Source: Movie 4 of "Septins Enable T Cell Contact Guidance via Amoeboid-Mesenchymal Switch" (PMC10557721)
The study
The authors place living human CD4+ T cells on flat, soft gels printed with narrow adhesive patterns of ICAM1 (lanes or orthogonal grids, lines 1 µm wide). They film cell shape and movement in control medium (DMSO) and with drugs acting on septins, myosin, dynein or microtubules.

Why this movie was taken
If it is Movie 4, it is the control for the grid experiments, with no septin inhibitor. Two fields are shown side by side, each centred on a cell. One colour is blue and the other yellow; the text does not say what they label in this movie. The grid is not obvious in the frames seen. Live imaging was by widefield epifluorescence at 37°C. The printed clock (min : sec) runs from 00:00 to 10:47, about 3 s per frame if evenly spaced. Scale bar 10 µm.

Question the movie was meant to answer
How do the shape and position of T cells on a flat ICAM1 grid change over time, and do they relate to the grid geometry?

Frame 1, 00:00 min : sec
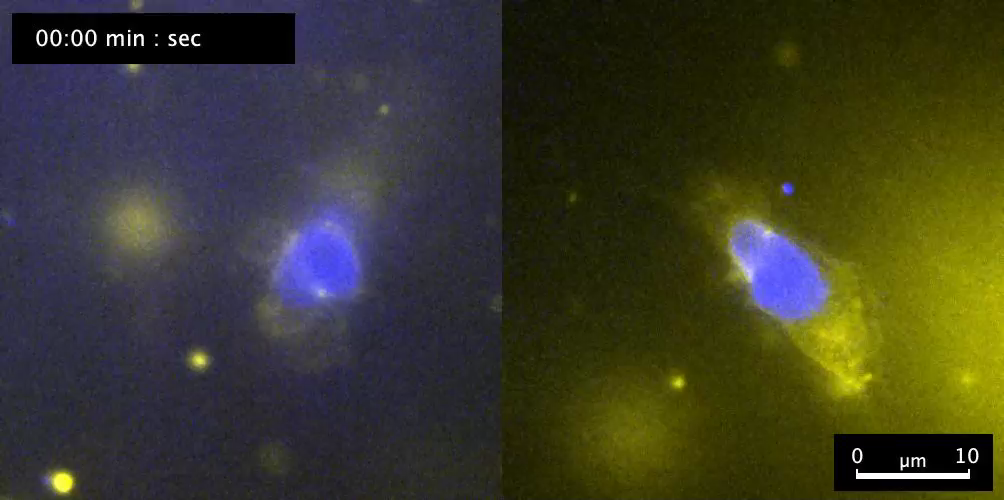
Each field centres on a human CD4+ T cell, probably squeezing through a soft fibrous matrix rather than crawling on a printed grid. No grid lines can be made out here. The paper's two preceding supplementary movies both show T cells among fibres; one is labelled for collagen-1, F-actin and nucleus, in the same scheme as the two labels here. I therefore read the compact body as the nucleus and the second label as F-actin, though neither is stated for this movie, nor is any drug. In T cells generally, actin polymerisation pushes the front, myosin II contracts the cortex and rear, and the nucleus, the largest and stiffest cargo, must be carried through every narrow place. Septins assemble on cortical actin and can partition it into segments.

The right cell is already polarised, about 25 µm long, with its nucleus stretched along the same axis and pinched into a smaller lobe at one end, suggesting that forces are deforming it. Second-label signal concentrates at the narrow far tip, which could be a uropod or an adhesive protrusion; one frame cannot give direction. The left cell has a rounder nucleus, about 7 by 9 µm, crossed by a faint labelled seam that ends in a bright spot, with faint extensions on opposite sides.

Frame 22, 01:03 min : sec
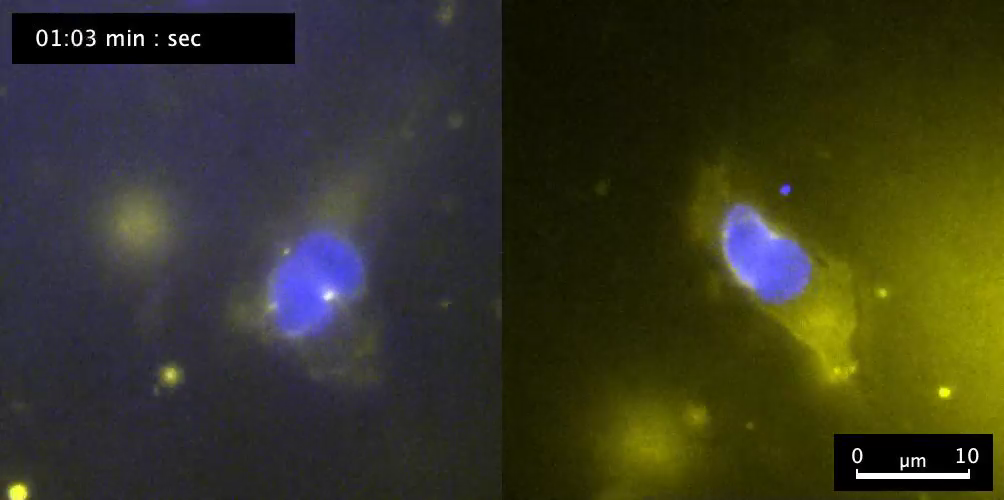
The right cell is crawling toward the end holding its smaller nuclear lobe. The nucleus and the bright narrow tip both shift that way by roughly 2 µm in a minute, while faint cytoplasm persists ahead. This makes the tip more likely a retracting uropod than a leading protrusion. The small lobe enlarges as the rear lobe shrinks, so nuclear material is probably being squeezed forward through the waist, by cortical contraction or by pulling from the front.

The left cell moves its nucleus about 2 µm away from the long faint extension. The nucleus becomes clearly two-lobed and about 10 µm long, although a lobe turning into focus may contribute. A bright spot of the second label sits in the deepening cleft, at the end of the seam crossing the nucleus, and shifts by less than 1 µm. If the label is F-actin, this is more likely the edge of an actin collar around the nucleus seen side-on than a centrosome. The nucleus seems to be sliding past it. Beyond that side, the cytoplasm spreads into two diverging lobes, opposite the third, faint extension, as expected of a T cell testing several paths at once.

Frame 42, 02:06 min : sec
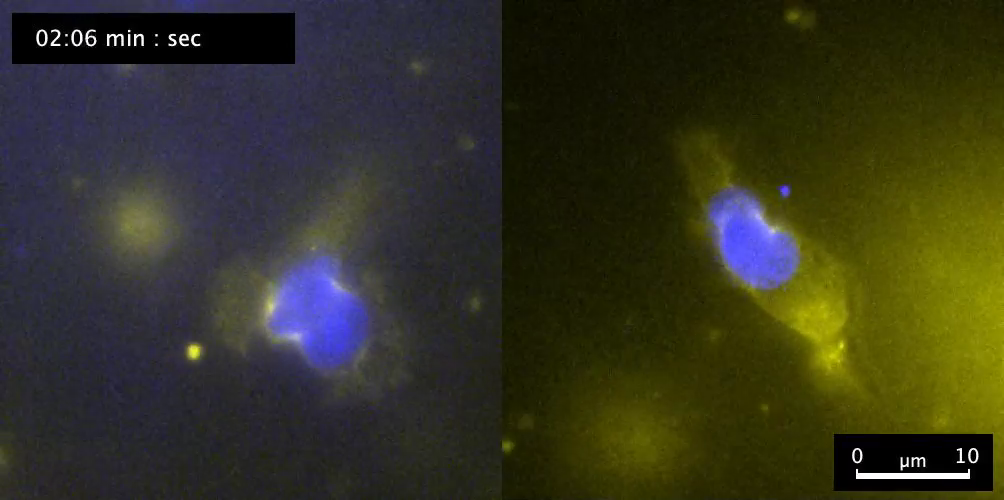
The left cell pulls its nucleus through an indentation that hardly moves. The lobe beside the long tapering extension shrinks while the opposite lobe swells, and the nucleus's far edge advances nearly 3 µm, yet second-label accumulations at the cleft and two other notches stay within about 1 µm. This looks like a local constriction that the nucleus slides past, not a dent it carries along. A collar of cortical actin would fit; so would a narrow place in the surrounding matrix that the cell lines with actin. The cleft spot thins into a streak, as the rim of a collar might when the nucleus leaves it, though refocusing could contribute. The cell keeps three arms, one broadening sideways, so it has not yet committed to one direction.

The right cell keeps crawling the same way. Its leading cytoplasm lengthens by about 2–3 µm, its nucleus follows by about 2 µm, and its bright tip draws forward, leaving a thin trailing strand. This supports the uropod reading: the rear probably retracts while a remnant stays adhered.

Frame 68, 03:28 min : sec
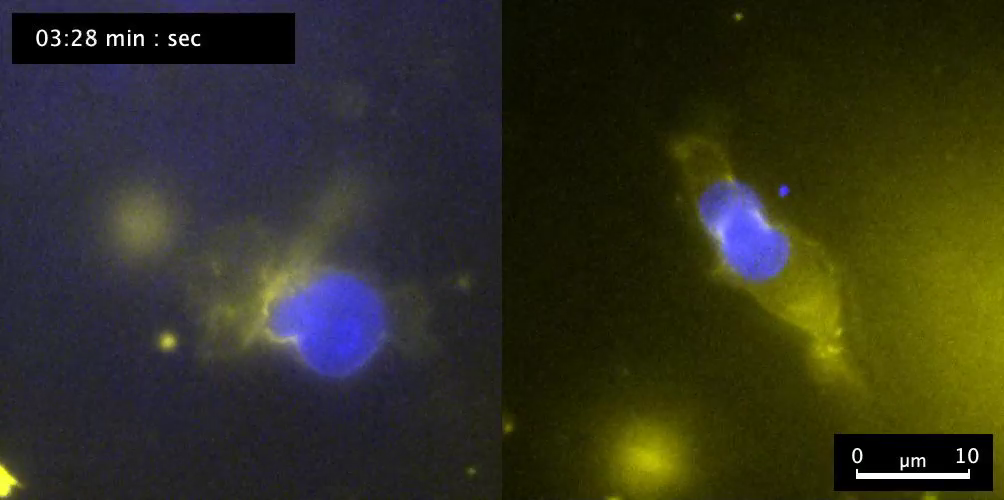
The left cell has nearly finished moving its nucleus past the constriction. The lobe beside the long extension empties, the opposite notch and its label disappear within about 40 s, and the nuclear body rounds up to about 9 µm. Only a small lobe remains, held between two label-rich patches that stay within about 1 µm of where they were. Restored roundness suggests that squeezing has eased elsewhere. Next to that lobe, the second label spreads into fibres that converge near the nucleus and fan into the broadening cytoplasm. If it marks F-actin, these are probably cortical bundles linking the remaining notch to the new arm; the movie cannot say whether septins or myosin run with them. The opposite arm withdraws as a faint lobe forms beyond the nucleus, so the cell is redistributing protrusions.

The right cell slows and then stalls. Its nucleus advances about 1 µm, nearly all before about 03:05, and its front barely advances. The nuclear waist nevertheless deepens on both sides, lined with second label, as the front lobe enlarges. The waist hardly shifts, consistent with a stationary constriction the nucleus is squeezing through. The bright rear also lingers, perhaps still adhered.

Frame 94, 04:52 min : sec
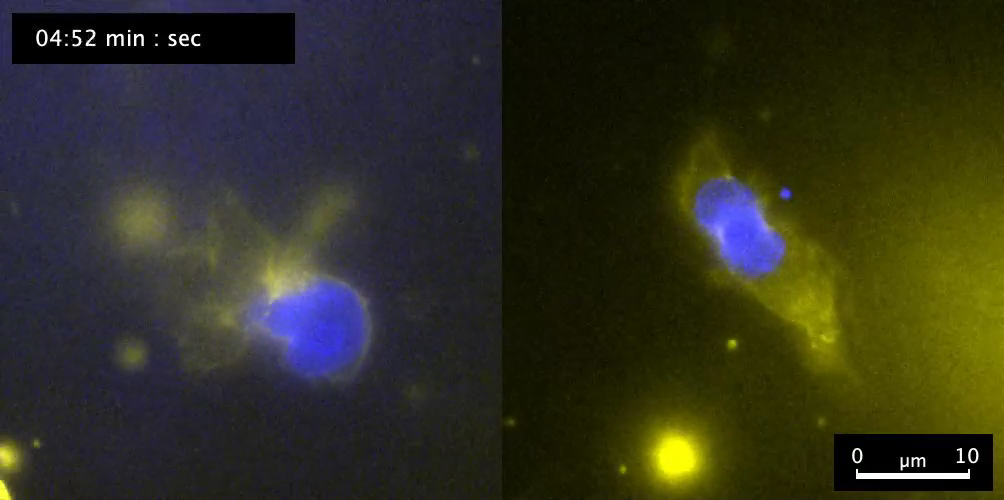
The left cell now reverses its nucleus, pulling it sideways toward the broad, branched cytoplasm. The nuclear body shifts about 1.5 µm that way, while the small lobe beside the lower notch stretches into a blunt nose; the label at that notch stays where it was during the first passage. The faint protrusion beyond the nucleus collapses within about 40 s, leaving a thin second-label rim. This suggests that side has become the rear, with cortical contraction pushing or linkage to the arms pulling the nucleus. Arms still diverge from a bright hub beside the nucleus, possibly a dense pool of cortical actin. In confined dendritic cells, a central actin pool forms between front and nucleus and pushes the surroundings apart (PMC12307229); whether this hub does so is a guess. One branch of the broad cytoplasm extends by about 3 µm while the long arm shortens by about 1 µm, so the long arm may be losing the competition.

The right cell nearly stalls, its nucleus advancing only about 0.5 µm. It extends a pointed side protrusion near the front between about 03:55 and 04:30, which blunts into the front by 04:52, perhaps a brief test of a new direction. The nuclear waist persists while its second label dims, so constriction may be easing, though focus could contribute.

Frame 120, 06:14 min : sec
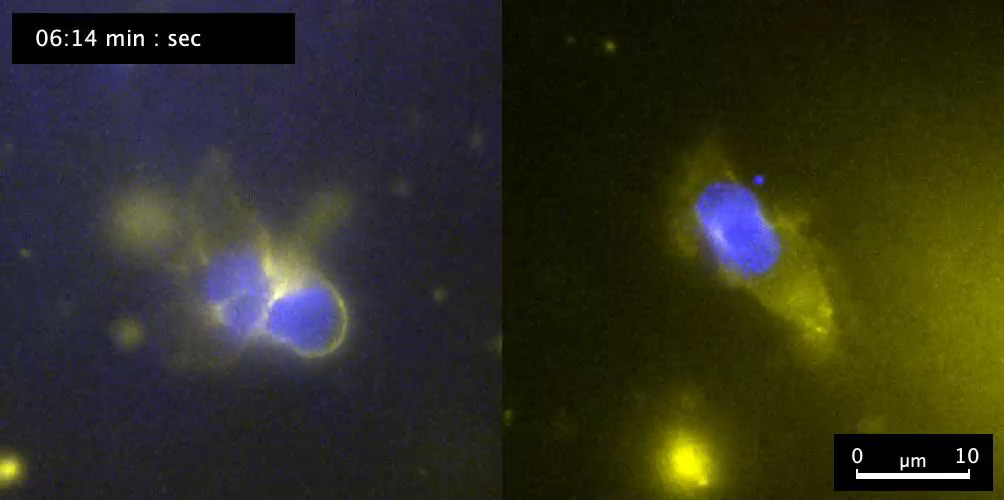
The left cell is now threading its nucleus through a neck about 3 µm wide into the broad, branched cytoplasm. The neck stays within about 0.5 µm of one place, flanked by the hub and by the notch that persisted from the earlier passage, so nuclear material passes a fixed constriction, now in the opposite direction. The transfer is steady: from about 05:10 the part still behind the neck falls from roughly 51 to 27 µm² in outline, about 22 µm² per minute, while the front lobe swells. That lobe is dimmer, perhaps because it flattens in thinner cytoplasm, though focus could contribute. The rear edge of the nucleus advances about 3 µm and the sharpening second-label rim about 2.5 µm, so a gap slowly opens between them. Contracting cortex could still drive the nucleus through fluid pressure; in T cells crossing endothelium, myosin IIA lies around and behind the nucleus and is needed to finish its passage (PMC3777879). Pulling from the growing front branch could also act. A second notch holds another labelled spot.

The right cell begins to choose a new direction. From about 05:00 it pushes a protrusion about 1 µm further from the flank beside its waist. The waist becomes shallower; label at that flank's notch brightens while the opposite notch dims. The rear draws in by about 1 µm without frontal advance.

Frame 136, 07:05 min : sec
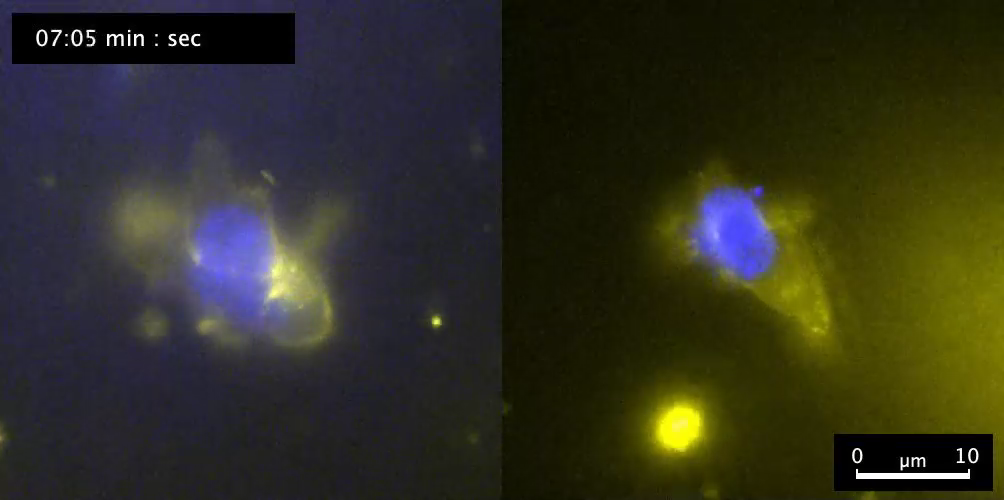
The left cell gets almost all of its nucleus through the neck in under a minute. The area still behind the neck falls from about 27 to 7 µm² by 07:02, about 25 µm² per minute, close to the rate before. The rear edge does retract faster as its lobe empties, but this mostly reflects the shrinking lobe, so no late release of stored elastic energy is needed. The front part grows to about 11 µm long and its leading edge advances about 4 µm into a slightly lengthening arm. The rear cortical rim follows by only about 1.5 µm, so the gap behind the nucleus opens to about 4 µm, filled by label-rich cytoplasm with bright puncta, possibly vesicles. The rim is therefore not pressing directly on the nucleus; pulling from the front, or pressure in the cytoplasm between rim and nucleus, seems likelier. Label stays at the neck, and a second labelled seam now crosses the passed nucleus between two notches, as if it had entered another collar. The cytoplasm flanking it condenses into a small bright-edged lobe, probably a withdrawing protrusion.

The right cell prepares to turn. Its old front tip retracts 1–2 µm while protrusions widen on both flanks. By 07:05 the nucleus starts to bulge toward one of them, around the label at its notch, which makes it more compact.

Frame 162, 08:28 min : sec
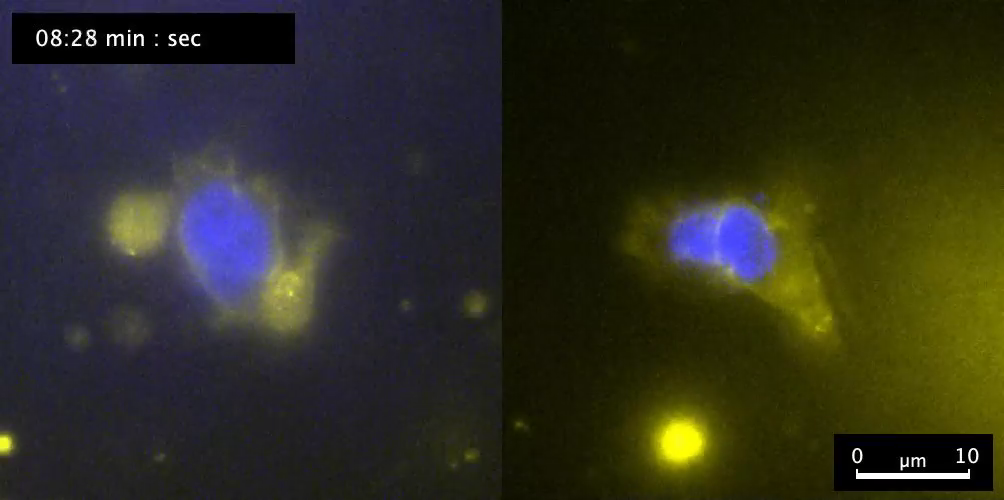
The left cell finishes threading its nucleus through the neck. The rear stub is drawn out by about 07:34, the second crease fades, and the nucleus becomes a smooth oval about 7.5 by 10 µm, its leading edge roughly 2 µm further on. As it relaxes, the vacated cytoplasm shrinks into a compact, puncta-rich rear, probably a uropod gathering organelles, and the hub loses its distinct form, as expected if the constriction has served its purpose. The small bright-edged lobe has largely withdrawn. A round body about 5.5 µm wide beside the cell, blurred in the same place since the start, comes into focus from about 08:00; it is a separate object, not one of the cell's arms.

The right cell turns. Its old front retracts while the flank protrusion extends a further 2 µm, and a new nuclear lobe steadily pushes into it, turning the nuclear axis by roughly 50°. A labelled seam separates the two lobes and runs through the place where the earlier notch lay, so the same constriction site probably now shapes nuclear entry into the new front. The uropod barely moves, so the cell is redirecting its front around an anchored rear. In other leukocytes a forward nucleus probes for wider pores (PMC12307229); that could be happening here, but no pores are visible.

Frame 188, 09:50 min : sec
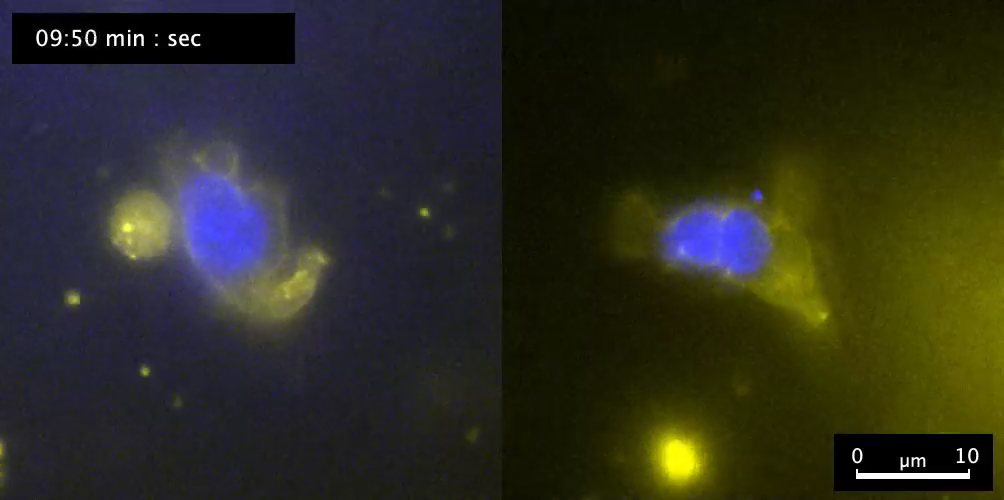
The right cell passes more of its nucleus forward into the new front. The leading lobe widens to about 5 µm while the rear lobe narrows from about 6.5 to 5.7 µm, and the nucleus's centre advances about 0.7 µm. The labelled seam stays within about 0.3 µm, so nuclear material is again passing a fixed constriction. The seam loses about half its contrast by 09:31, which would fit a collar relaxing as the two lobes become equal, though focus could contribute. The front advances little and the rear tip draws in by about 1 µm. A second protrusion grows from one flank, roughly at right angles to the leading one, so the cell has not committed fully to its new direction.

The left cell gathers itself behind its relocated nucleus. The nucleus's tapered trailing end draws in by about 2 µm, its front advancing under 1 µm, as expected if it is relaxing. The compact rear unfolds into a bright-edged, curved tail, so it was probably a pliable uropod rather than a fixed organelle pocket. A small round outline sharpens at the front, possibly a bleb or vacuole.

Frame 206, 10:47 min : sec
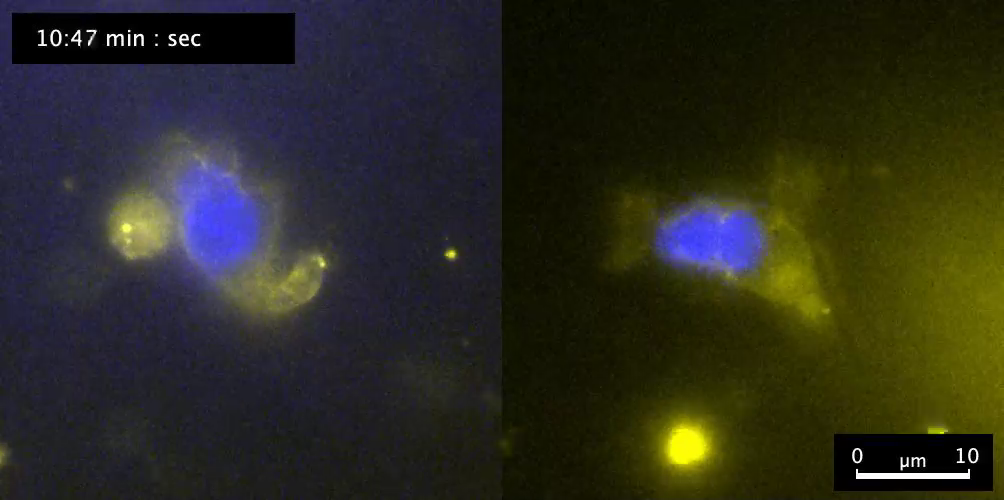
The left cell starts deforming its nucleus again, so the relaxation noted earlier was only a pause. From about 10:09 the leading end narrows into a small lobe that moves about 1 µm into the front cytoplasm, beside a second-label streak that may mark another constricting bundle. The round outline at the front persists until about 10:37, then loses definition, which would fit a resorbing bleb, though focus could contribute. The curved tail thins slightly but its tip stays put, probably because it is still adhered.

The right cell eases its nucleus forward by about 0.5 µm while the uropod tip holds, so the cytoplasm between them lengthens. The waist stays about 5 µm wide and its weakened labelled seam neither fades further nor moves, so the constriction persists and nuclear passage has become slow. The front flares, and the flank protrusion persists.

Both cells have repeatedly reshaped and repositioned their nuclei past nearly fixed, label-lined constrictions while keeping several arms. That would fit amoeboid T cells working through pores, but cells on adhesive lines could also branch, and this movie shows neither pores nor lines.

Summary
Two human CD4+ T cells move by extending and withdrawing arms while repeatedly squeezing the nucleus past narrow, label-lined places. The paper's two preceding supplementary movies show T cells among fibres, one in labelled collagen with nucleus and F-actin in the same scheme, so these cells are probably inside a 3D gel and the second label is probably F-actin. Neither is stated, nor is any drug. The narrow places could be matrix pores, collars made by the cells, or both.

The left cell first moves its nucleus past a nearly stationary notch (00:00–03:28), then reverses. From about 05:10 it threads the nucleus through a neck about 3 µm wide, at a steady 20–27 µm² of outline per minute, mostly finishing by 07:05. By 08:28 the nucleus is a smooth oval roughly 10 µm from its 02:06 position. The emptied rear becomes a compact pocket, then a curved tail by 10:47.

The right cell crawls at 1.5–2 µm per minute until about 03:05, then stalls. It begins a new flank protrusion at about 05:00 and turns around a rear that barely moves, its nucleus entering the new front from about 07:00. Front pulling, cytoplasmic pressure and cortical contraction could all contribute.

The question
No, not for a grid. The movie shows how shape and position change: the left cell reverses its nuclear movement and redistributes arms (02:06, 06:14, 08:28), and the right cell goes from a straight, elongated form (00:00, 02:06) to a bent one, its nuclear axis turning by roughly 50° (06:14, 08:28, 10:47). No grid can be seen, and the file is probably not the grid control, because its sister movies show T cells among fibres and do not match the lane movies listed under their numbers. Several diverging arms (left at 06:14, right at 10:47) need no grid to explain them. An image of the surroundings, collagen or ICAM1 print, is needed.

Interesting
1. The nucleus slides past nearly fixed, label-lined notches in opposite directions (02:06, 06:14), and one labelled notch persists through both passages. In the right cell, a labelled site stays put from about 03:28 to 10:47 while the nucleus changes direction through it. In the paper's collagen movie, an F-actin ring around the nucleus likewise stays within about 1 µm while the nucleus moves through it. An actin collar, perhaps with myosin and septins, might divide the cell and meter nuclear passage, or actin might line a pore. Moderately sure of the stationary notch, unsure of its makeup. Test: image septin, myosin II and collagen together, then inhibit septins or myosin.

2. The left nucleus passes the neck at a steady rate, yet the gap between it and the rear rim widens from about 1 to 4 µm (04:52–07:05). This argues against a rim pushing directly and against a late elastic snap, but not against pressure or front pulling. Moderately sure of the rates, measured in outline rather than volume. Test: confocal tracking of nuclear volume, with laser cuts ahead of and behind the nucleus, myosin inhibition, and dynein or LINC-complex disruption.

3. In the right cell the flank protrusion starts about two minutes before the nucleus enters it (05:00, 07:05–08:28), while the old front retracts. Nuclear entry might commit the cell to a direction; forward nuclei are known to gauge pore size in other leukocytes (PMC12307229). Low confidence, from one turn. Test: relate nuclear entry to protrusion survival in many cells with the matrix imaged.

